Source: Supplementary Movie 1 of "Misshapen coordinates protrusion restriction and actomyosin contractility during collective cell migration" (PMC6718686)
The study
The authors use border cells, a small cluster of somatic cells in the Drosophila egg chamber that serves as a model of collective migration. They deplete the Ste20-like kinase Misshapen (Msn) by RNAi and examine the cluster's behaviour, shape and cytoskeleton.

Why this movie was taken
It compares a control cluster (top, labelled mCherry RNAi) with an Msn-depleted cluster (bottom, labelled msn RNAi) in dissected, living egg chambers. RNAi is driven with c306-Gal4; depletion at the 25 °C used for live imaging is described as partial. Both express LifeAct::GFP, an F-actin probe, shown in white on black. Automatic tracking is overlaid: a circle marks the cluster and a red line its track; the line is already drawn in the first frame. Spinning-disk confocal, one image every 3 min; the printed clock runs from 00:00 to 05:27 (apparently h:min). The lower panel is blank in the last frame. Scale bar 50 µm.

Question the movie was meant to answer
How does the position of the cluster change over time in each condition, and do the two differ?

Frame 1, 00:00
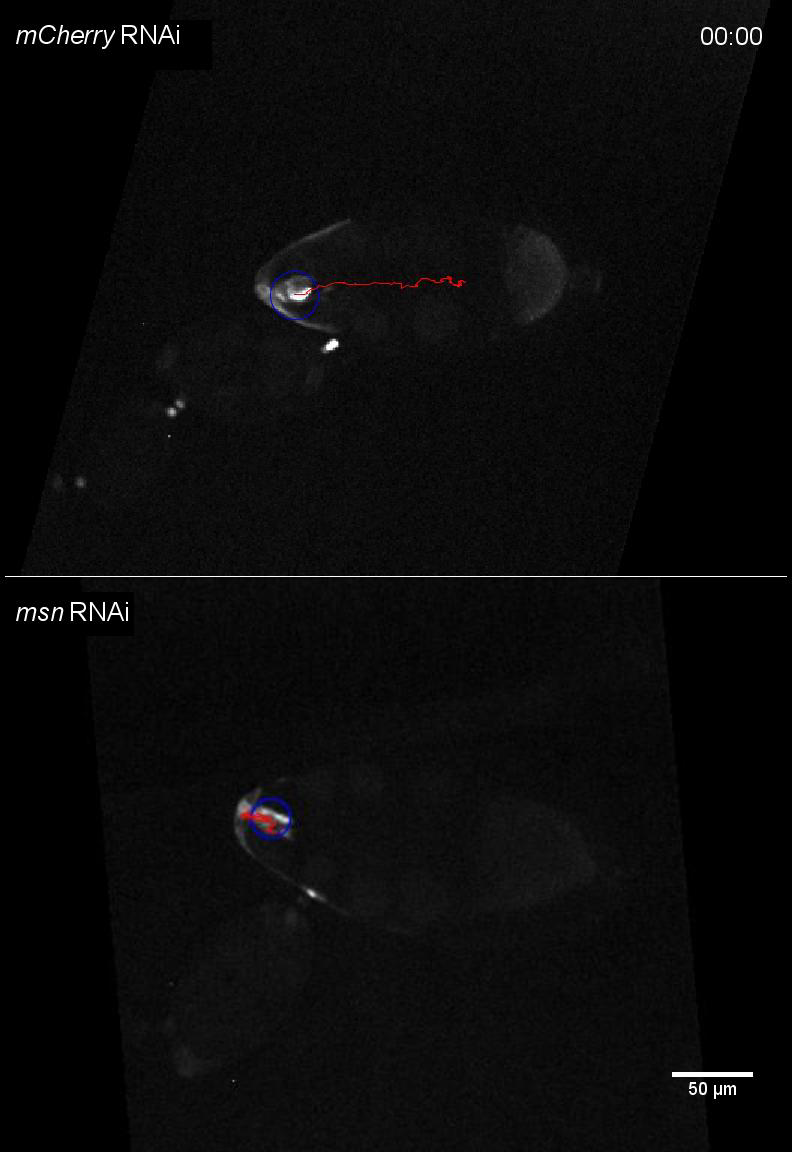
Each egg chamber is a germline cyst, with nurse cells in front and the oocyte behind, wrapped in follicular epithelium. At stage 9, polar cells at the anterior tip secrete the JAK/STAT ligand Unpaired, which recruits neighbouring follicle cells as border cells. In normal development these carry the polar cells out of the epithelium and squeeze between nurse cells to the oocyte, guided by PVR and EGFR ligands. Rac-driven actin protrusions at the front, E-cadherin grip on the nurse cells and actomyosin contraction at the rear must be coordinated across the group. The experiment asks whether this journey still works when Msn is partially depleted.

Both clusters are now close to the anterior epithelium, with the nurse-cell territory ahead. The control is compact and rich in F-actin, and a faint, thin extension already points from it toward the oocyte. The msn RNAi cluster is more elongated, its LifeAct concentrated in a streak in the same direction, so it has not obviously failed to form or polarise. Either cluster may still be attached; this resolution cannot tell. LifeAct also marks anterior follicle cells. The dim, filled body at the posterior of each chamber is the oocyte, not a cap of labelled follicle cells, although a brighter posterior rim in the control may include some. The oocyte is about 80 µm long in the Msn-depleted chamber and 40 µm in the control, so the Msn chamber is probably older; in other work wild-type clusters mostly detach at oocyte lengths of 50–70 µm (PMC9519887). The pre-drawn tracks preview later positions rather than past movement.

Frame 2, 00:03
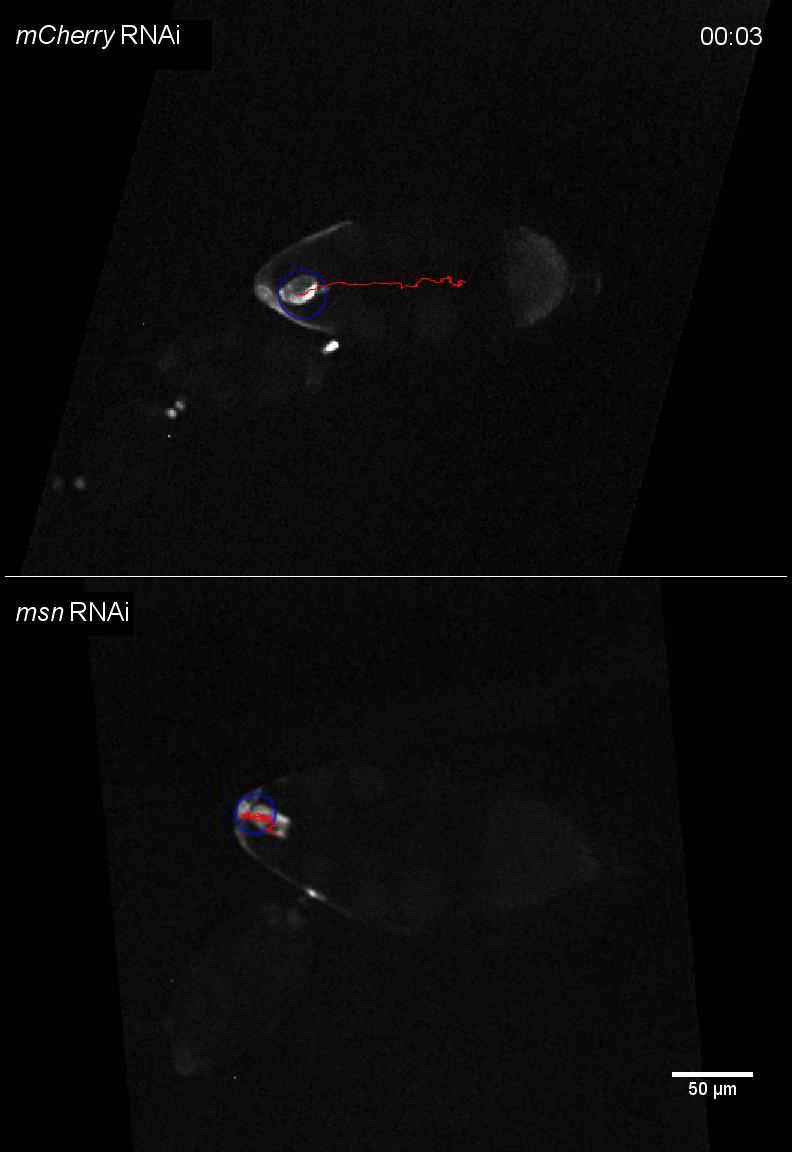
Both clusters remodel their actin within these three minutes, but only the control shows a hint of advance. Its LifeAct is resolving into a ring around a dimmer centre, strongest on the oocyte-facing side, where the thin extension toward the oocyte persists. This fits a cluster whose F-actin lies mainly at the outer cortex, where border cells push and pull against nurse cells, with polar cells probably in the dim core. The cluster has shifted about 2–5 µm toward the oocyte while the anterior epithelium stayed put. That is plausible for border cells, but one interval cannot separate migration from a change of shape or focus.

The Msn-depleted cluster stays at the anterior tip, but its front is active: the actin streak now ends in two short, bright prongs facing the oocyte. Its cells are therefore protruding, perhaps at two places at once instead of through one leader. The tracking circle jumps back by roughly 9 µm, yet the cluster's front end hardly moves; redistributed signal near the epithelium probably drew the tracker backward, rather than the whole group retreating. Continued attachment could explain the lack of advance, but is not shown.

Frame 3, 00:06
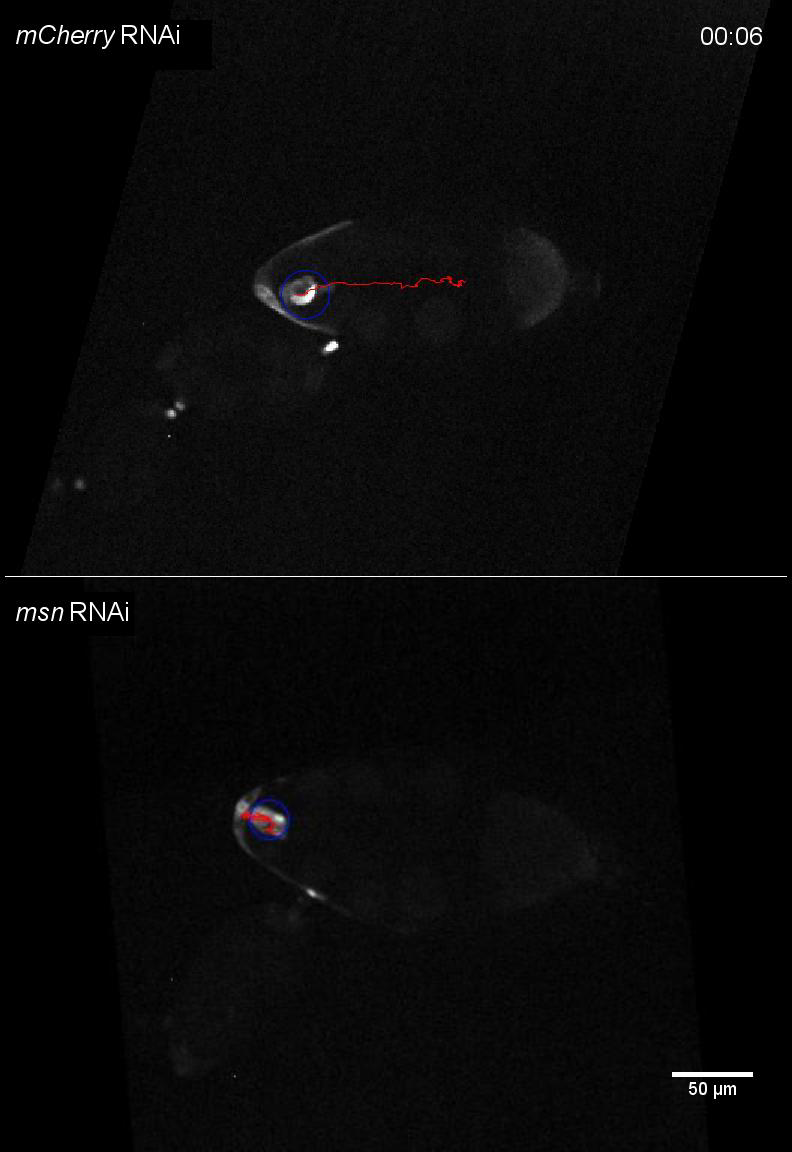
Neither cluster makes clear headway in these three minutes; both mainly rearrange their actin. The control rounds up from an oblique oval into a compact ring, with LifeAct still strongest on the oocyte-facing and lateral side and the thin extension still out ahead of it. Its centre moves by only a micron or two, so the earlier hint of advance is not yet sustained. Rounding without travel probably reflects cortical actomyosin tension pulling the group together around a persisting leader, although a small rotation or focus change could look similar.

The Msn-depleted cluster draws its two front prongs into a blunter end, with F-actin concentrated at its front outer edge, and reads as a body more distinct from the anterior epithelium. Its tracking circle returns about 8 µm toward the oocyte while the cluster's front slips back by only about 3 µm. This strengthens the view that the previous backward jump was a tracking error caused by nearby epithelial signal. The cells can still remodel and polarise actin, but do not convert it into displacement here; whether they remain tethered behind is unresolved.

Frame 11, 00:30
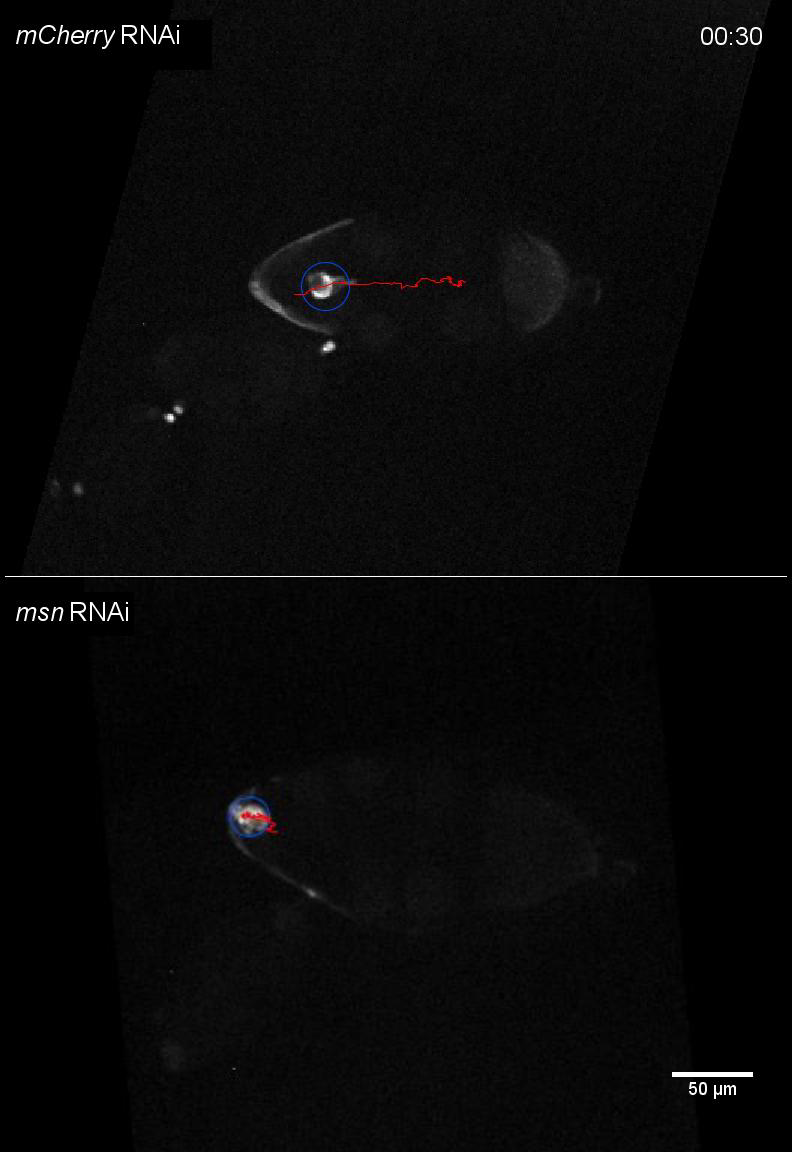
The control cluster is now truly migrating. It advances about 13 µm toward the oocyte in 24 minutes, roughly 0.5 µm/min, while the front of the oocyte stays put, so a dark gap of nurse-cell territory opens behind it. The gain builds over successive time points. LifeAct stays strong in the cluster's cortex, and the thin extension, partly hidden by the track, stays out ahead throughout, so the body is following a persistent leading protrusion. Repeated protrusion, grip on nurse cells and rear contraction would explain such progress, though forces are not measured here.

The Msn-depleted cells protrude too, but take it back. Their front is two-pronged around 00:12 and tapers to a thin point toward the oocyte at 00:15–00:18; by 00:24 this is gone and the cluster has rounded into a mass against the anterior tip. Its front draws back by about 10 µm, more than the roughly 5 µm the tip itself shifts outward, so this is a change in the cells. The extension is thus brief and is withdrawn without moving the body. Contraction while still tethered to the epithelium is a likely cause, so the apparent separation at 00:06 probably was not detachment.

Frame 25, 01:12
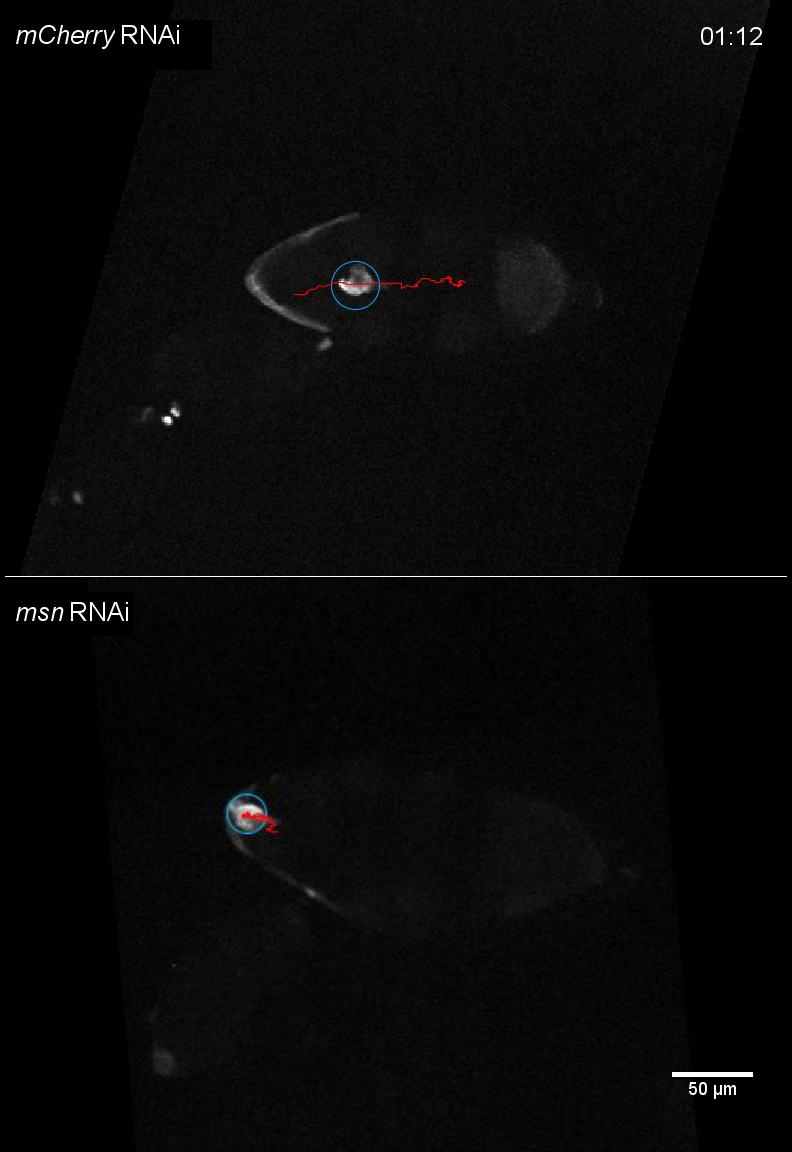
The control cluster keeps migrating between the nurse cells, gaining about 18 µm toward the oocyte in 42 minutes (roughly 0.4 µm/min), but it moves in bursts. The leading extension points straight ahead at 00:36. By 00:45 the body has advanced about 8 µm, roughly into the space the extension occupied. The cluster then nearly stalls until 00:57, while a front extension is still out but bent to one side, and this shortens and fades after about 01:03 as the cluster steps forward again. This fits a protrusion gripping nurse cells while rear contraction brings the group up behind it, with the pause perhaps a search for a path, though neither adhesion nor force is visible. Cortical LifeAct shifts around the ring and ends bright at the rear, perhaps marking contraction or just cluster rotation. The front of the oocyte moves forward by several micrometres, probably as it grows, which slightly shortens the route.

The Msn-depleted cluster makes no net progress: it stays rounded against the anterior epithelium, its LifeAct still strong and patchy. Actin is therefore not lacking. It now shows no clear extension, so a failure to detach remains likely, but poor protrusion or coordination could also hold it there.

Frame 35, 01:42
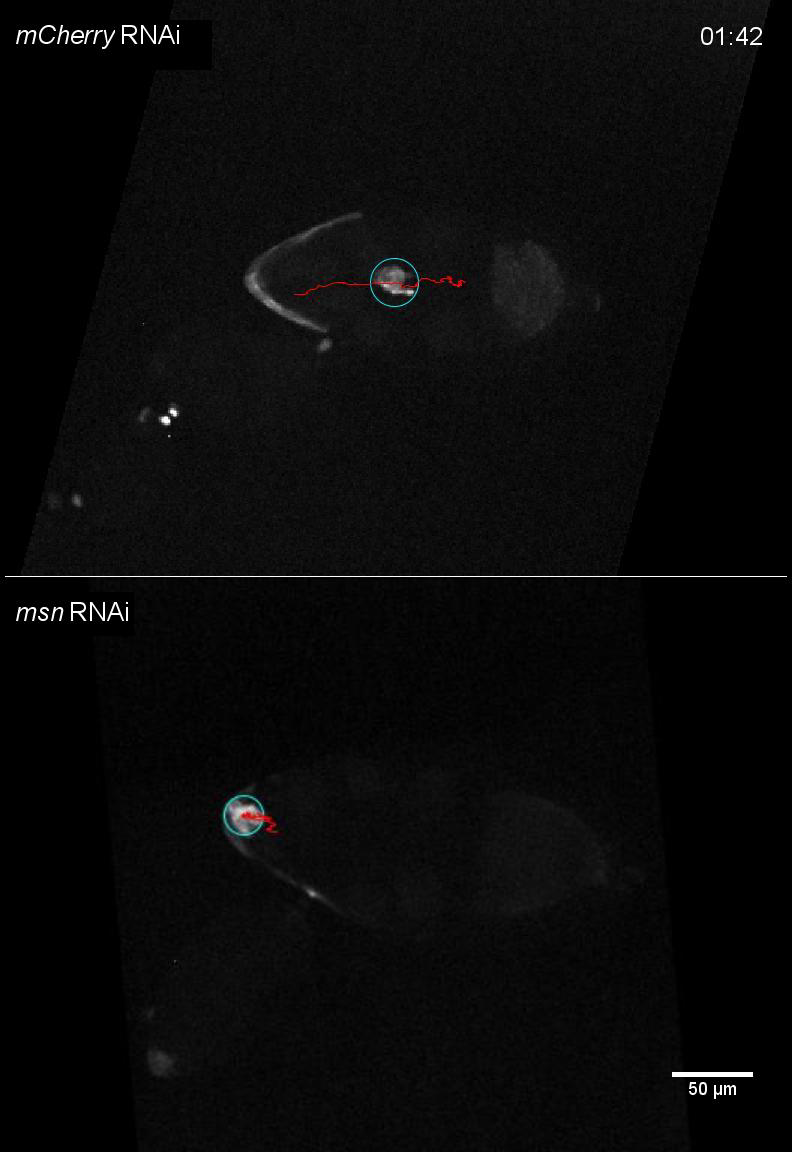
The control cluster makes its fastest run so far, gaining about 24 µm toward the oocyte in 30 minutes, but the speed is uneven. It covers roughly 18 µm by 01:27 (about 1.2 µm/min), then slows to about 0.4 µm/min while the anterior epithelium stays put. The run begins with LifeAct brightest at the rear. By 01:27 the strongest F-actin is on the oocyte-facing side, and it ends as a streak along the front flank. This order fits rear contraction pushing the group forward, followed by new actin at the leading side. Cluster rotation carrying a bright cell forward would look similar. In other studies, border cells tend to switch from a fast, directed phase to slower, more tumbling movement midway; this slowdown could be its beginning or just another pause.

The Msn-depleted cluster remains rounded at the anterior tip, shifting only about 2 µm, together with the tip itself. Its F-actin remains strong, so the block persists without visible loss of actin; attachment is still likely but unproven.

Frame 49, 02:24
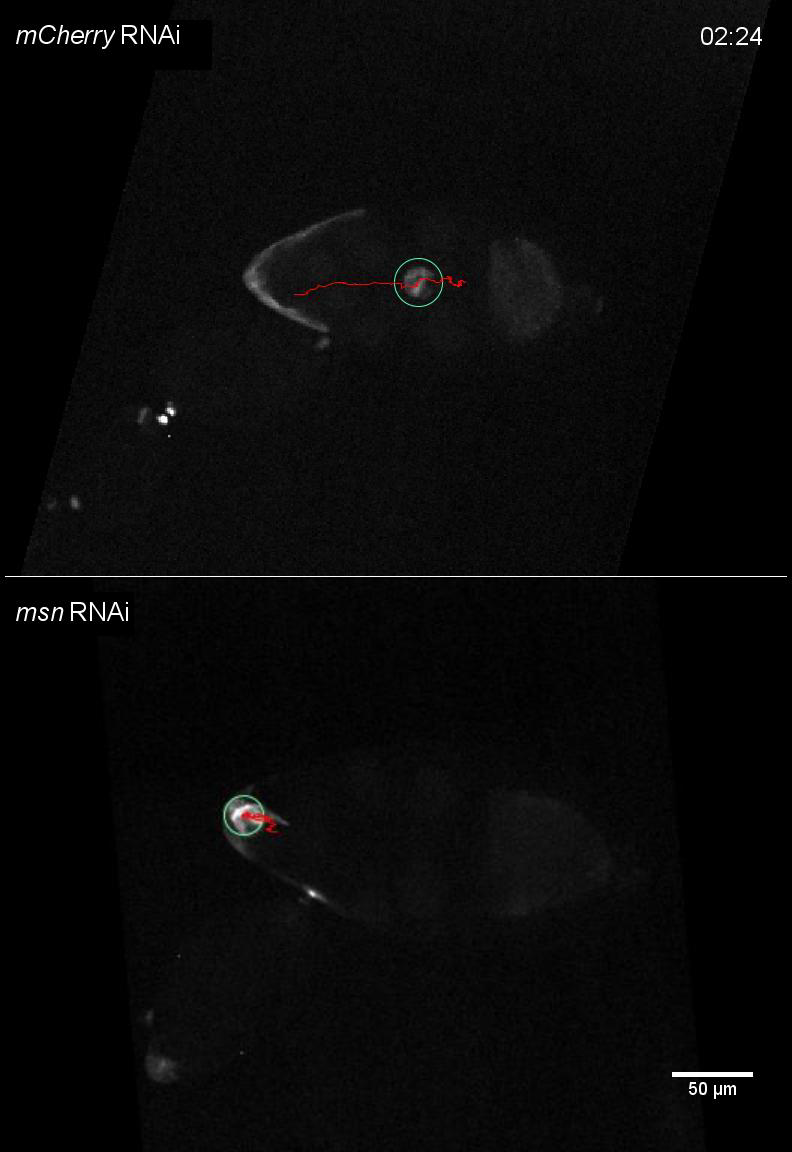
The control cluster keeps advancing, then changes mode. It gains about 14 µm by 02:09 (roughly 0.5 µm/min), with strong F-actin on its front flank and, at 02:03, a short taper toward the oocyte. It then nearly stalls, rounds up and drifts sideways a few micrometres as that actin dims into a faint internal streak, its LifeAct falling by about 40%. The anterior epithelium keeps its LifeAct brightness, so bleaching alone does not explain the dimming. The cluster has probably lost its dominant front and begun to tumble, supporting the suggested slower second phase, although a focus change could contribute.

The Msn-depleted body stays at the anterior tip, but it again protrudes: a thin, LifeAct-positive process toward the oocyte is clear by 02:15 and reaches about 15 µm beyond the body at 02:24. With the brief spike of the first half hour, this is a second extension in apparently the right direction, so inability to protrude looks unlikely as the block. The body does not follow, suggesting failed detachment, traction or contraction. The frames cannot tell which.

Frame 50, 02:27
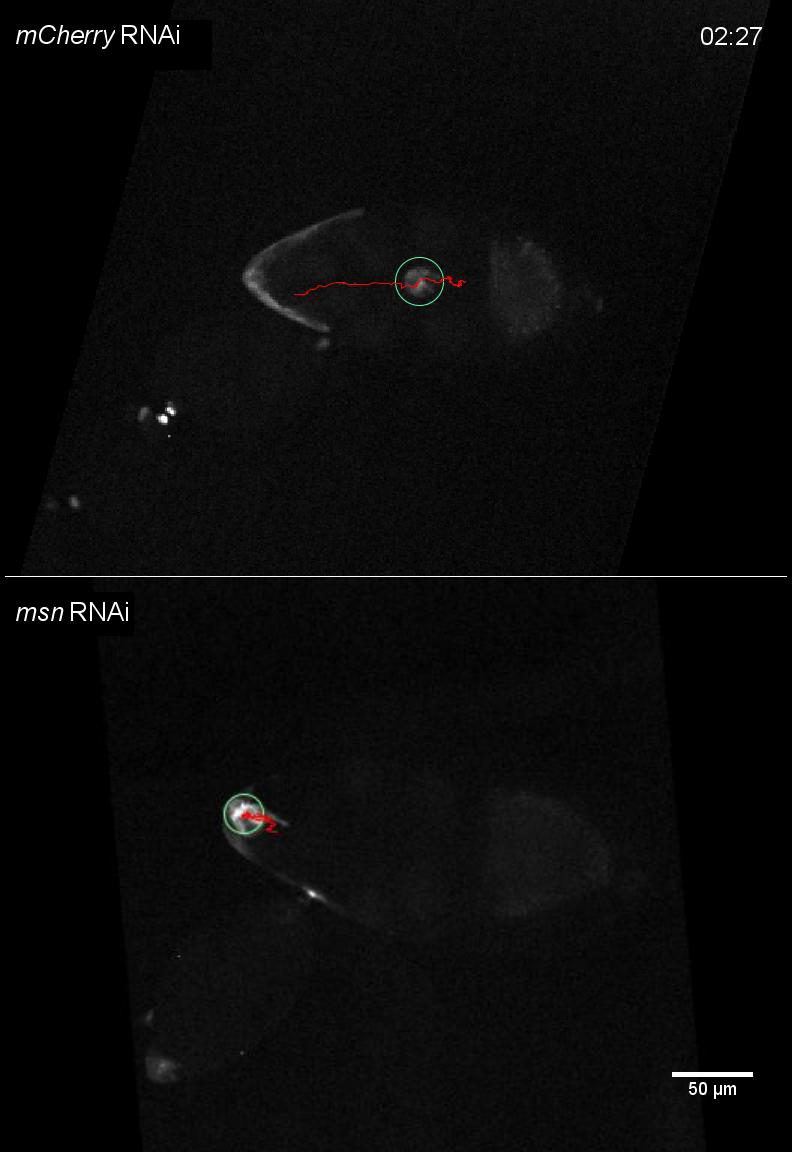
Neither cluster travels measurably in these three minutes. The control stays paused midway through the nurse cells, its centre moving less than about 1 µm, while the internal F-actin streak breaks into a weaker, more diffuse patch. This continues the loss of a dominant front and would fit cells exchanging places within a tumbling group. The anterior epithelium and the oocyte keep their brightness, so the weakening is probably in the cluster, although a single optical section can also lose a bright cell as the group turns.

The Msn-depleted cluster keeps its body against the anterior tip and its thin process extended, with the process tip essentially where it was. LifeAct within the body shifts from an arc to a more compact patch, so actin is still turning over. The process has now lasted about twelve minutes since it became clear at 02:15 without drawing the body forward. That is still short, so it only slightly strengthens the idea that extension is uncoupled from body movement, whether by a tether, weak grip or poor contraction.

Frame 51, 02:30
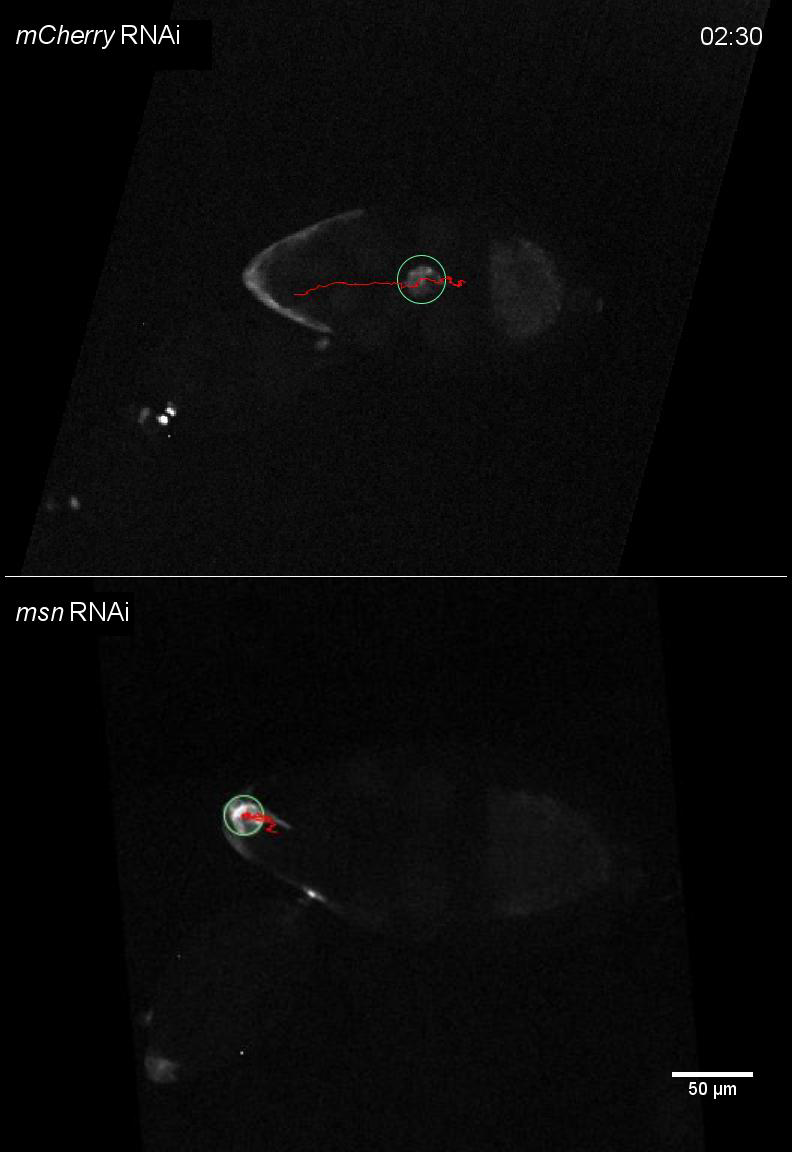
Neither cluster makes a clear move in these three minutes. The control stays midway through the nurse cells, its centre shifting only about 2 µm, within its recent jitter. Its F-actin gathers from a diffuse patch into a brighter spot and partial arc on the oocyte-facing flank, with no overall gain in signal. The cluster could be rebuilding a front after the pause, or a bright cell could be rotating through a tumbling group. One frame does not establish a new front.

The Msn-depleted body remains against the anterior tip, while its LifeAct reorganises from a compact patch back into a curved band. Its process persists toward the oocyte, about 15 minutes after it became clear, and its tip shifts by no more than 1–2 µm. Actin remodelling and a lasting extension still bring no body displacement, but this interval cannot separate a tether from weak grip or poor contraction.

